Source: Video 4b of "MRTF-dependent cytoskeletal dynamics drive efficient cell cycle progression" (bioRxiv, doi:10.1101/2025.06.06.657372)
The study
The authors remove the transcription cofactors MRTF-A and MRTF-B, partners of SRF, from cultured mouse cells and test what they do in cell shape, movement and proliferation.

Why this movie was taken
It is one of a set comparing untreated cells, cells given 4-hydroxytamoxifen (4OHT), and cells given 4OHT then doxycycline. The cells are SV40-immortalised mouse embryonic fibroblasts (Mrtfa-/-; Mrtfb fl/fl, DoxMRTF-A; apparently line 1F2). 4OHT deletes Mrtfb; doxycycline would switch on HA-tagged MRTF-A with GFP. This movie is the 4OHT condition, without doxycycline. It is a single panel of label-free phase images (Phasefocus Livecyte, 10x objective) in greyscale, with no fluorescent marker; the GFP channel is a separate movie. Imaging began about day 12 after 4OHT, at about 2 images per hour. The printed clock runs from 000 to 4309 with no unit; over 140 frames this fits minutes (about 31 min per frame, about 72 h), although the video legend says 40 h. No scale bar.

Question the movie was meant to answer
What are the shape, movement and division of these cells over the recording?

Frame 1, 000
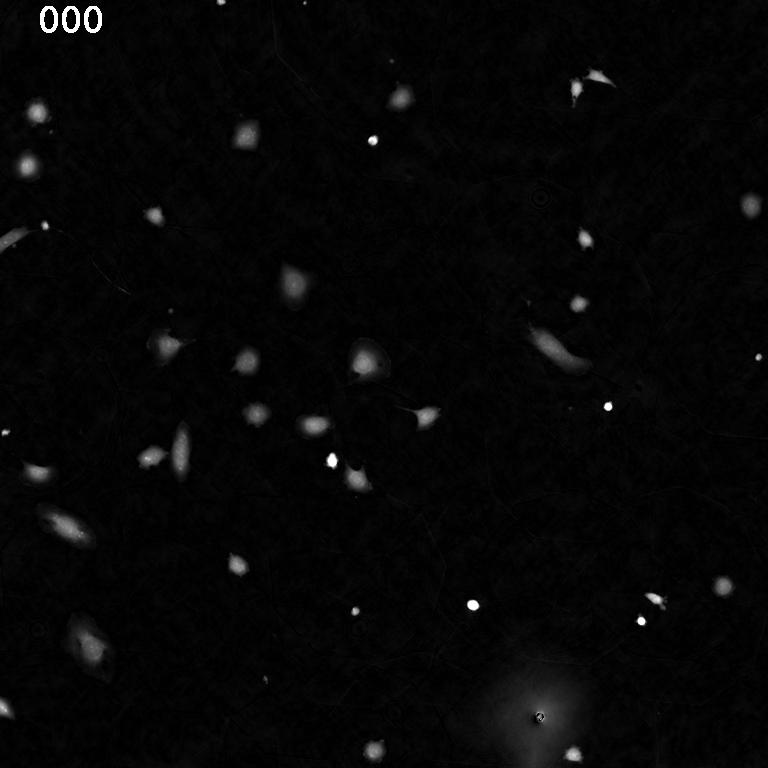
These are immortalised mouse fibroblasts, cells that normally spread and crawl by pushing out actin-rich lamellae, gripping the substrate through focal adhesions and pulling up the rear with myosin II. From other work, MRTFs couple this machinery to transcription: G-actin holds MRTF inactive, and when Rho-driven polymerisation depletes G-actin, MRTF enters the nucleus and joins SRF to switch on genes for actin, myosin and adhesion proteins. These cells already lack MRTF-A, and 4OHT should have deleted Mrtfb about 12 days ago, so most should lack both; the movie cannot show which cells escaped deletion. SV40 large T, which disables p53 and Rb, should remove many brakes on division, making any failure to proliferate informative.

At the start the population is sparse and the cells mostly isolated. Phase signal tracks thickness and dry mass, and many cells are compact mounds with little visible lamella. A few have spread a thin skirt around a thick nuclear region, some are spindle-shaped, and several carry a short tail or spike, so polarity is varied and often weak. The smallest, most intense bodies are rounded cells, either mitotic, loosely attached or dying; one frame cannot decide. Weak spreading fits reduced contractile and adhesive capacity, but recent plating could look similar, and movement and division remain to be seen.

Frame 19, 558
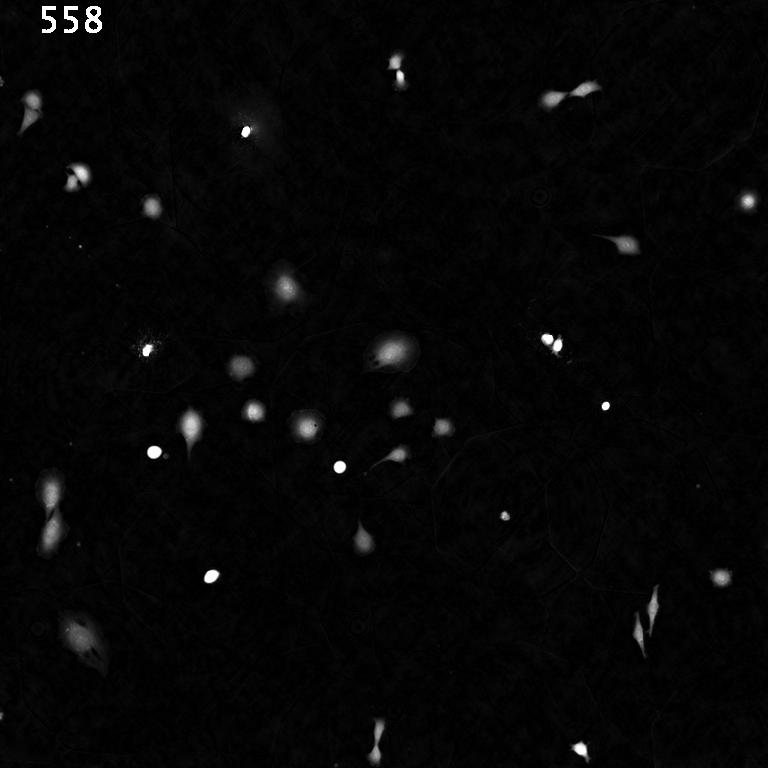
At least part of this population is still cycling. Three cells, including the long one near the lower left edge and two near the centre, round up between about 186 and 279, and by 372 each is replaced by two re-spread daughters. Several other new pairs also look like division products. Mitotic rounding and cleavage therefore still work in these cells, though some may have escaped Mrtfb deletion.

Other cells fail to re-spread. The broad elongated cell on the far side collapses by 93 onto a trail of specks and is still condensed hours later, too long for an ordinary mitosis, so it is probably dying. A compact upper-left cell shrinks by 465 and a spread cell on the left shrinks shortly before 558, each into a dense body ringed by specks. Both may also be dying, though retraction fibres could look similar. Three smooth ovals have rounded, possibly in mitosis.

Several compact cells barely move or spread over roughly nine hours, weakening recent plating as the explanation. A few crawlers drag thin tails, consistent with slow rear release, probably from weak myosin contraction or uneven adhesion turnover.

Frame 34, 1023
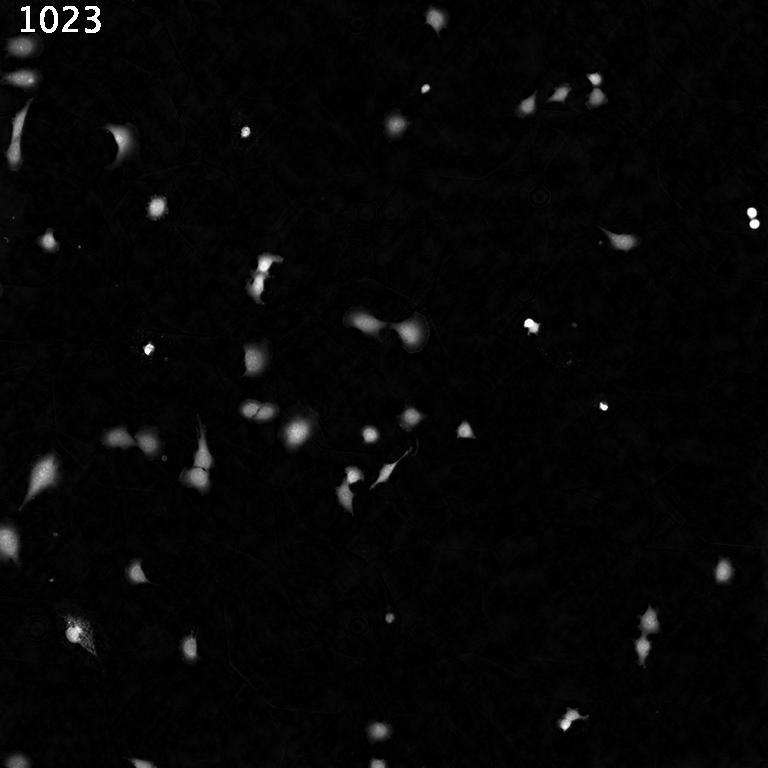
This population is proliferating, and mitosis is completed quickly. All three smooth rounded cells from 558 have divided by 620, confirming that rounding was mitotic, and the nearby tailed cell has split as well. The broad central cell is still spread at 806, is two spheres at 868 and is re-spreading at 930; by 1023 one daughter has a wide thin lamella. Cortical contraction, cytokinesis and re-adhesion can therefore all work here, although Mrtfb status is unknown cell by cell. At the far side, another cell has just become two spheres.

Separation after division is slow. Several sister pairs remain adjacent for hours, and the tailed cell's daughters stay joined by a thin strand before drawing together, so weak motility, persistent adhesion or late abscission are all possible.

Death probably continues alongside division. The speck-ringed body has stayed condensed for nearly eight hours, favouring death over retraction fibres, and the large spread cell at lower left has abruptly collapsed, leaving a granular footprint.

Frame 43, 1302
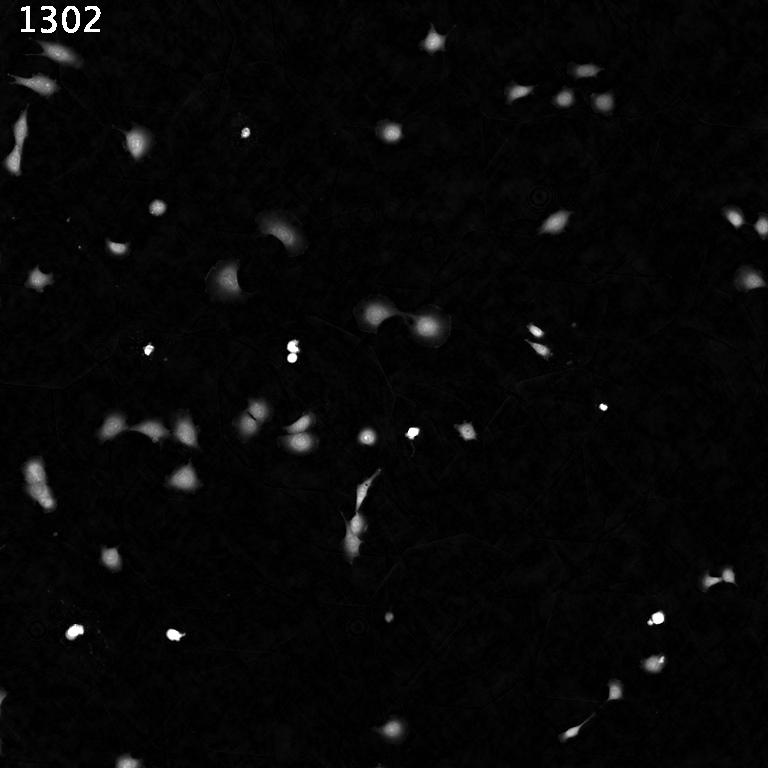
The population keeps proliferating, and some daughters now separate well. The large tapered cell near the left edge rounds at 1085, is a lobed body at 1178 and two re-spread daughters by 1302; the thick cell below the centre divides similarly. The lobes are probably blebs, common where cortical actomyosin is under pressure during cytokinesis. Another spread cell becomes two spheres between 1240 and 1302.

The irregular pair left of centre spreads broad lamellae by 1116, then moves apart as two crescents with concave rears facing each other. Their actin-driven fronts and myosin-dependent retraction therefore work, so slow sister separation is not universal. Such repolarisation may reflect contact inhibition of locomotion. The central sisters instead spread widely yet stay tethered, suggesting delayed abscission or a persistent adhesion.

The footprint-leaving cell remains condensed after more than four hours, favouring death. Two other cells have newly become dense, with mitosis and death both possible.

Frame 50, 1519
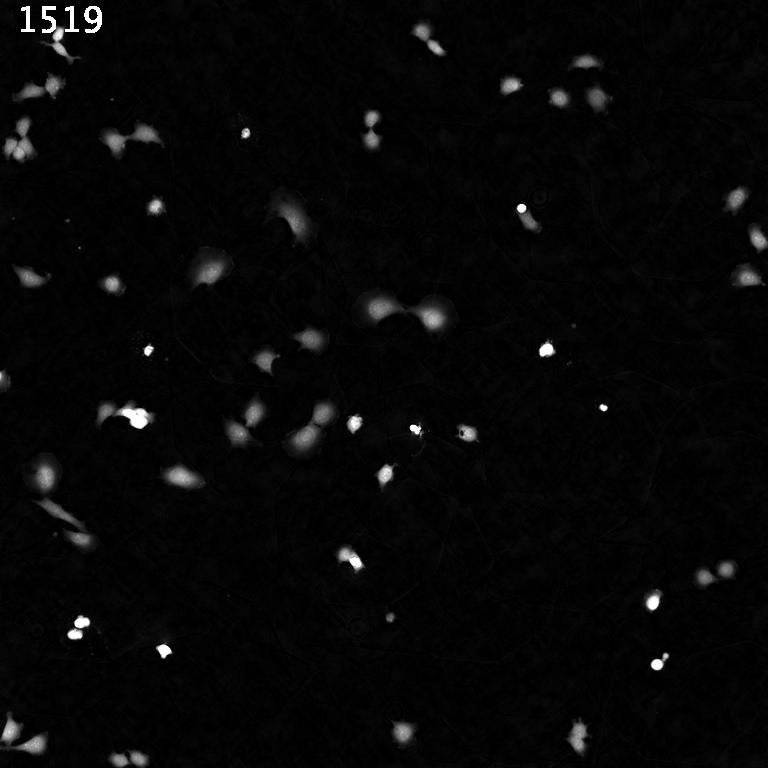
A burst of mitoses continues, and relatives often divide almost together. The cell above the central tethered sisters is a sphere at 1457, two bodies at 1488 and two re-spreading daughters by 1519. Both left-edge sisters round up and leave four cells. In the chain of three, the outermost cell divides before its neighbour rounds, so shared birth times probably keep their cycles in step. The dense doublet at 1302 re-spreads and separates, confirming that cytokinesis and repolarisation can both succeed.

Rounding is not always followed by visible division. The upper tailed cell loses its strand, rounds by 1426 and later re-spreads as a single body, suggesting transient contraction or failed division. One of 1302's newly dense cells re-spreads by 1333, then condenses again, so unstable adhesion or blebbing is also possible.

The long-condensed, footprint-leaving cell has not divided: a neighbour crawled beside it and rounded up, leaving death the likelier reading.

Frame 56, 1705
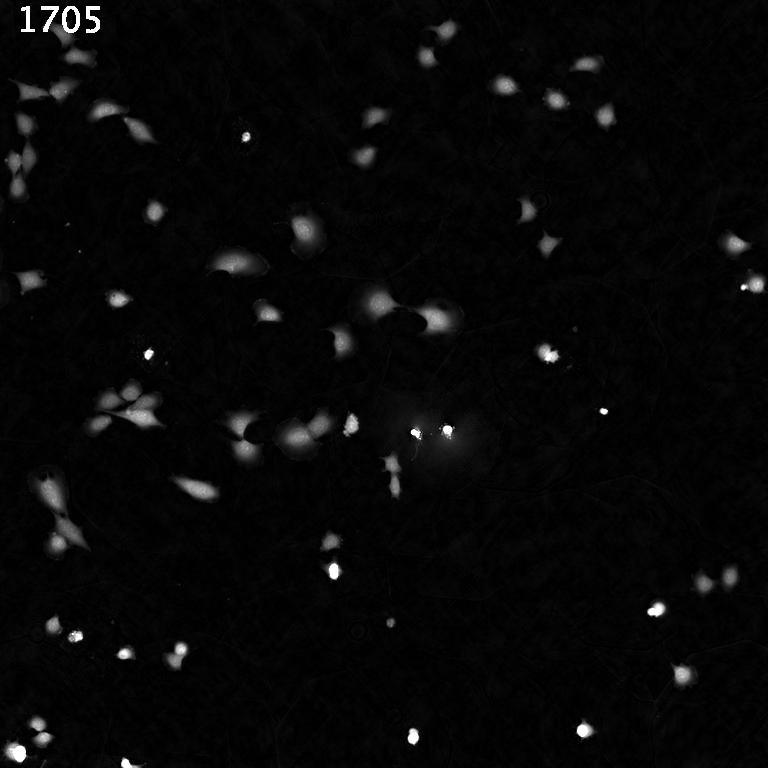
The population keeps dividing, though its offspring do not all recover alike. The compact cell below the centre is a sphere at 1550, two bodies by 1612 and a pair of slender daughters soon after, so cleavage and re-spreading take only a few frames. The cell beside the footprint-leaving body also divides; one daughter stays close while the other crawls away and later condenses. The dense body itself becomes granular without dividing, strengthening the reading of death.

Sister behaviour diverges too. The chain of three becomes a five-cell cluster that stays in contact, probably through persistent adhesion and weak dispersal, while several pairs elsewhere pull apart.

Rounding is again not a reliable sign of mitosis. Near the right edge of the lower field, a sphere with a small attached body, probably a bleb, re-spreads as one cell by 1550, consistent with transient loss of adhesion.

The vacuole-bearing cell right of centre shrinks from about 1612 into a dense body ringed by specks, so it is probably dying.

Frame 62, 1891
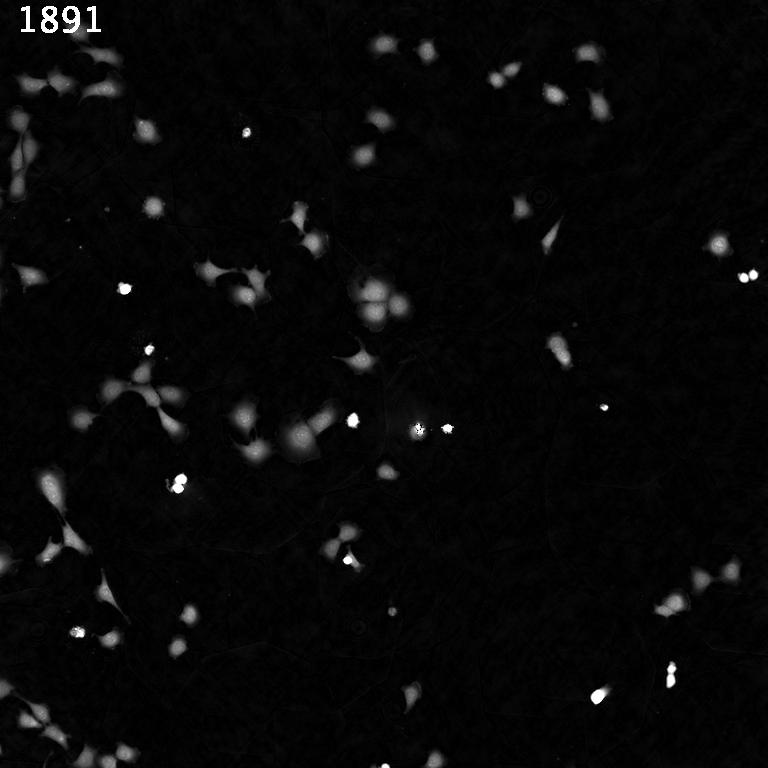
The population is in another round of mitoses, and siblings again divide nearly in step. The two broad cells above and left of the central pair become spheres at 1798 and 1829; each is two bodies one frame later, then re-spreads, so rapid mitotic shape change remains intact.

The central sisters show that their tether can bear tension. By 1767 the far sister has retracted against its partner and rounded; it then cleaves, leaving a compact trio. The five-cell cluster gains a sixth member the same way, so clustering here partly reflects division without dispersal.

Some cells contract before committing. The isolated spindle condenses at 1736, partly relaxes, then becomes a sphere at 1860 and two bodies by 1891. A dense, lobed cell right of centre shows two bodies at 1736, collapses again from 1767, then re-spreads at 1860 as a two-lobed unit, probably two cells in contact. Condensation there is not death, and it may hide a division.

One slender daughter crawls to a condensed body and appears to merge with it, possibly engulfing a corpse, though overlap could look similar.

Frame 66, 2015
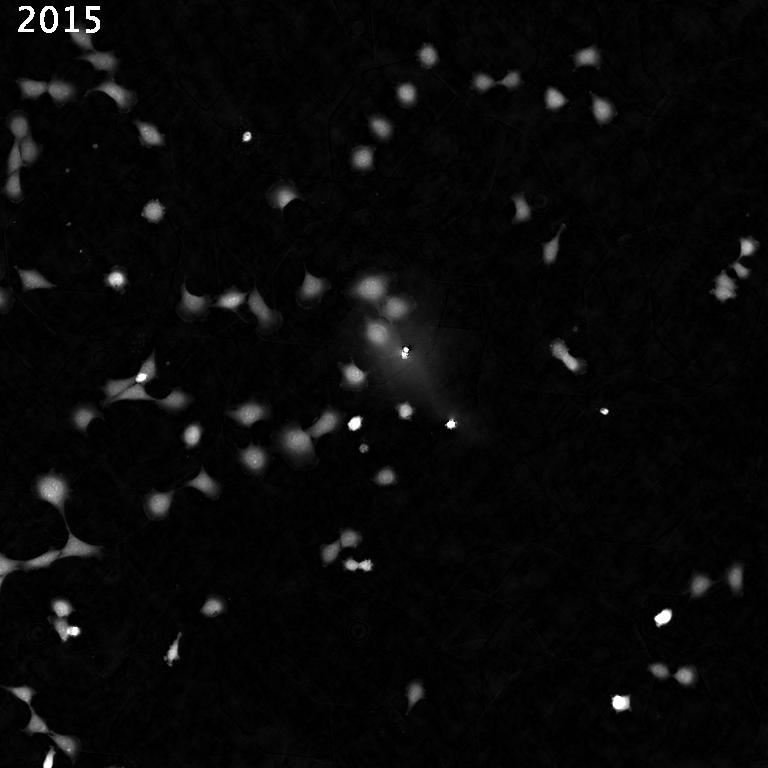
Dispersal is now the main activity, as daughters of the recent mitoses repolarise. The central trio loosens: from 1953 its lower member pulls away, so even that persistent contact can be released. Two groups to its left break up as well, several members becoming crescents with concave rears facing former partners, again consistent with contact inhibition of locomotion. The clustered cells at left lose a member that trails a tail at 1953, then contracts into a compact body, as if rear release triggered retraction.

Living cells also gather corpses. The left cluster's uppermost cell reaches the speck-ringed body that has lain still for about a day; by 1953 the body leaves its footprint, and by 2015 it lies over the cluster. Capture is clear, engulfment is not.

Division continues. The isolated spindle's daughters re-spread within one or two frames but keep a thin link at 2015, and at the right edge a cell beside a recent doublet rounds at 1953 and has probably divided by 1984.

The granular body right of centre separates from its overlapping cell by 1984 and drifts toward the trio, so that contact was not stable engulfment; the surrounding haze is probably optical, not lamella.

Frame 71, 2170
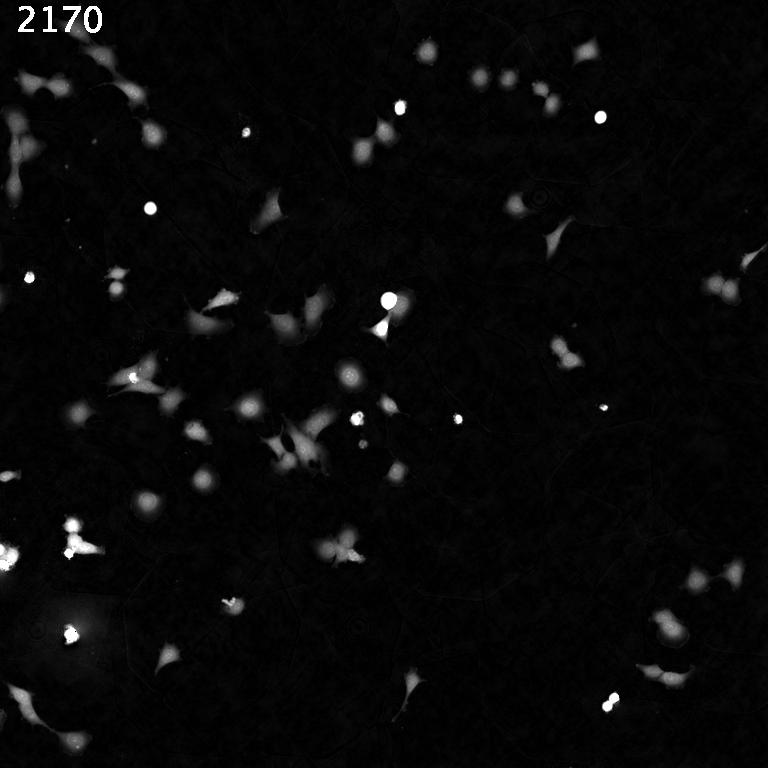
The population continues to divide quickly, and the new daughters re-spread within a frame or two. The thick cell left of centre is elongated at 2077, two spheres by 2108 and a pair spreading against a larger neighbour by 2139. The dense cell farther left and an upper-right cell cleave on similar schedules. Three fresh spheres, one in the central trio, suggest that more mitoses are coming.

In the lower-left chain, the long tether behaves as a contractile link. Its far cell condenses at 2077, and by 2108 a sphere sits beside its partner. The cells are probably reeled together by actomyosin, with adhesion loss or mitotic rounding contributing. The cluster stays lobed and dense, so division, blebbing and death remain open.

A smooth oval near the centre-left instead becomes knobbly, as in cortical blebbing, then flattens as one cell by 2170, again showing rounding without division.

The granular body meets the trio's lower cell at 2046 and stays on it through 2139; by 2170 that cell has contracted, so corpse uptake is possible but unproven.

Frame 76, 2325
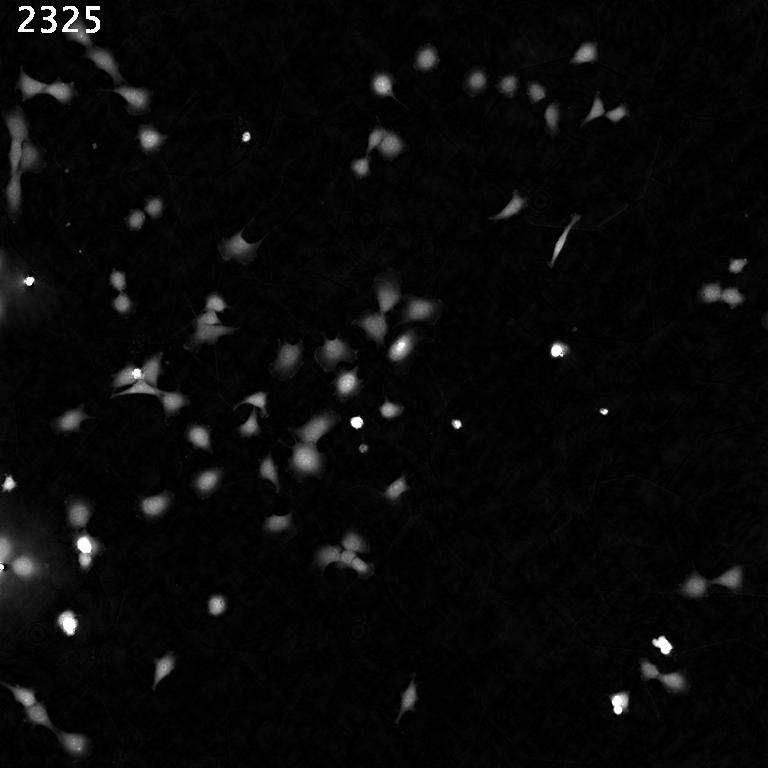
The three spheres seen at 2170 were mitotic: two have cleaved by 2201 and the upper-right one by 2232, with daughters re-spreading in about a frame. The wave also reaches a flat cell left of centre, which is a sphere at 2232, lobed at 2263 and two crescents with concave edges facing by 2325. Its sister had cleaved about two hours before it rounded, so sisters stay only loosely in step.

Dispersal accompanies it. The slender pair beside the large central cell separates, its members turning from touching partners into single crawlers.

Contraction without cleavage also recurs. A compact cell below the left cluster condenses, blebs and relaxes repeatedly as one body, probably from unstable cortical tension or adhesion. Right of centre, two joined cells collapse by 2201 into one dense mass that persists, possibly dying. A large lower-right cell has just condensed, its fate open.

The trio's lower cell has re-spread around a dense spot, consistent with corpse uptake, although overlap would look similar.

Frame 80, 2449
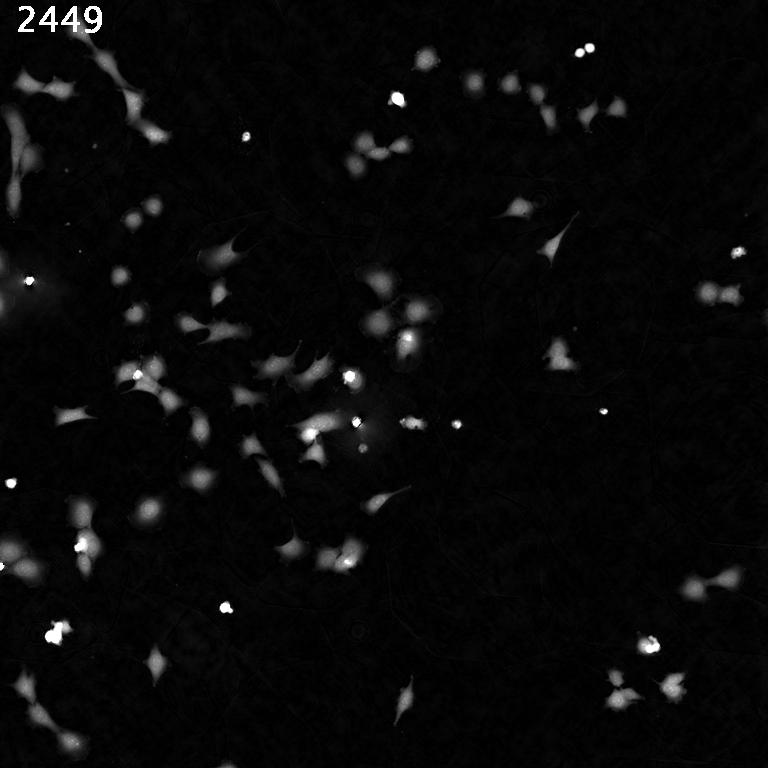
The population is still in a mitotic wave. The thick cell beneath the elongated central cell rounds by 2356, stays spherical for another frame, and is two spheres at 2418 and two re-spreading daughters at 2449. A member of the upper-centre trio cleaves by 2387, leaving a four-cell group, and the upper-right cell goes from sphere to two bodies in one frame.

Contraction remains reversible in other cells. The dense mass right of centre re-spreads from 2387 into a lobed group, so my suspicion that it was dying looks wrong. An upper-left cell condenses at 2356, re-spreads as one body and joins the neighbouring chain. The dense lower-left body instead keeps changing its lobes, consistent with persistent blebbing, while a compact cell nearby stays condensed from 2387, its fate open.

The crescent-shaped sisters left of centre part, one meeting a slender neighbour, so dispersal here also creates new contacts. Two nearby broad cells elongate, leaving spikes along concave edges, probably retraction fibres where adhesions release late.

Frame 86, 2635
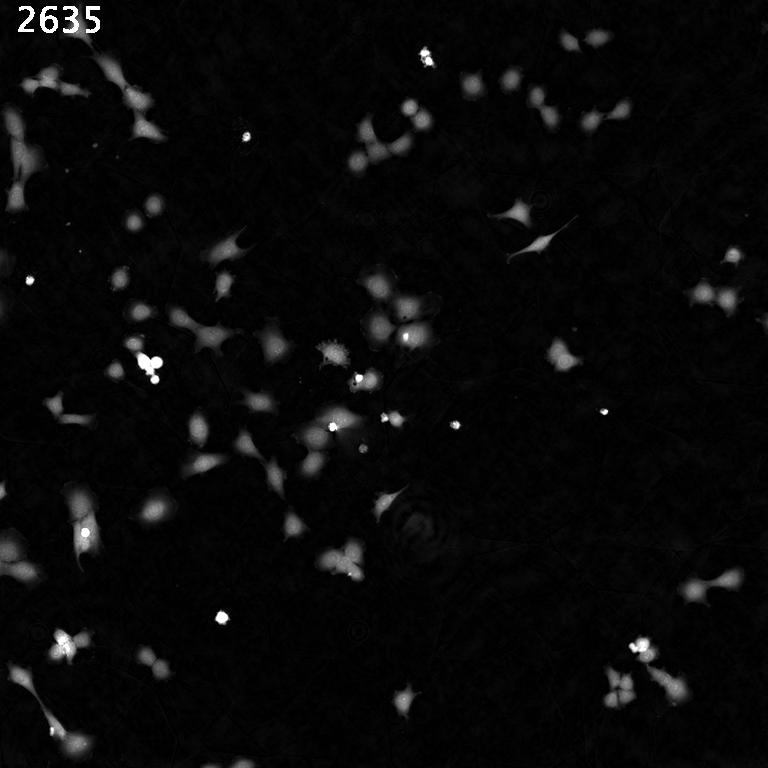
Mitoses continue, though they now involve a smaller share of the cells, and sisters still divide close together. The flat left-hand spindle is a sphere at 2511 and two bodies at 2542; the lower-left diamond-shaped cell cleaves one frame earlier. At upper left, one sister is two bodies by 2511 and the other by 2604, leaving four cells, so their clocks have drifted slightly. A lower-right cell divides to leave a four-cell rosette, which again suggests poor dispersal. Mitosis is not always brief: the dense upper-centre cell stays rounded from 2449 to 2511 before cleaving by 2542. The left cluster now holds several dense spheres, probably further mitoses. Near the top, another sphere at 2604 is a lobed, speckled body by 2635, so its cleavage may be abnormal.

Contraction without division also recurs. One spike-edged central cell condenses at 2573, re-spreads, and ends fringed with short spikes, probably retraction fibres. The compact lower-left cell condensed since 2387 re-spreads, then condenses again, suggesting an unstable balance between adhesion and cortical tension.

Near the centre, a cell extends over the granular body by 2511, and the body then moves with it, consistent with capture or engulfment, though simple adhesion remains possible.

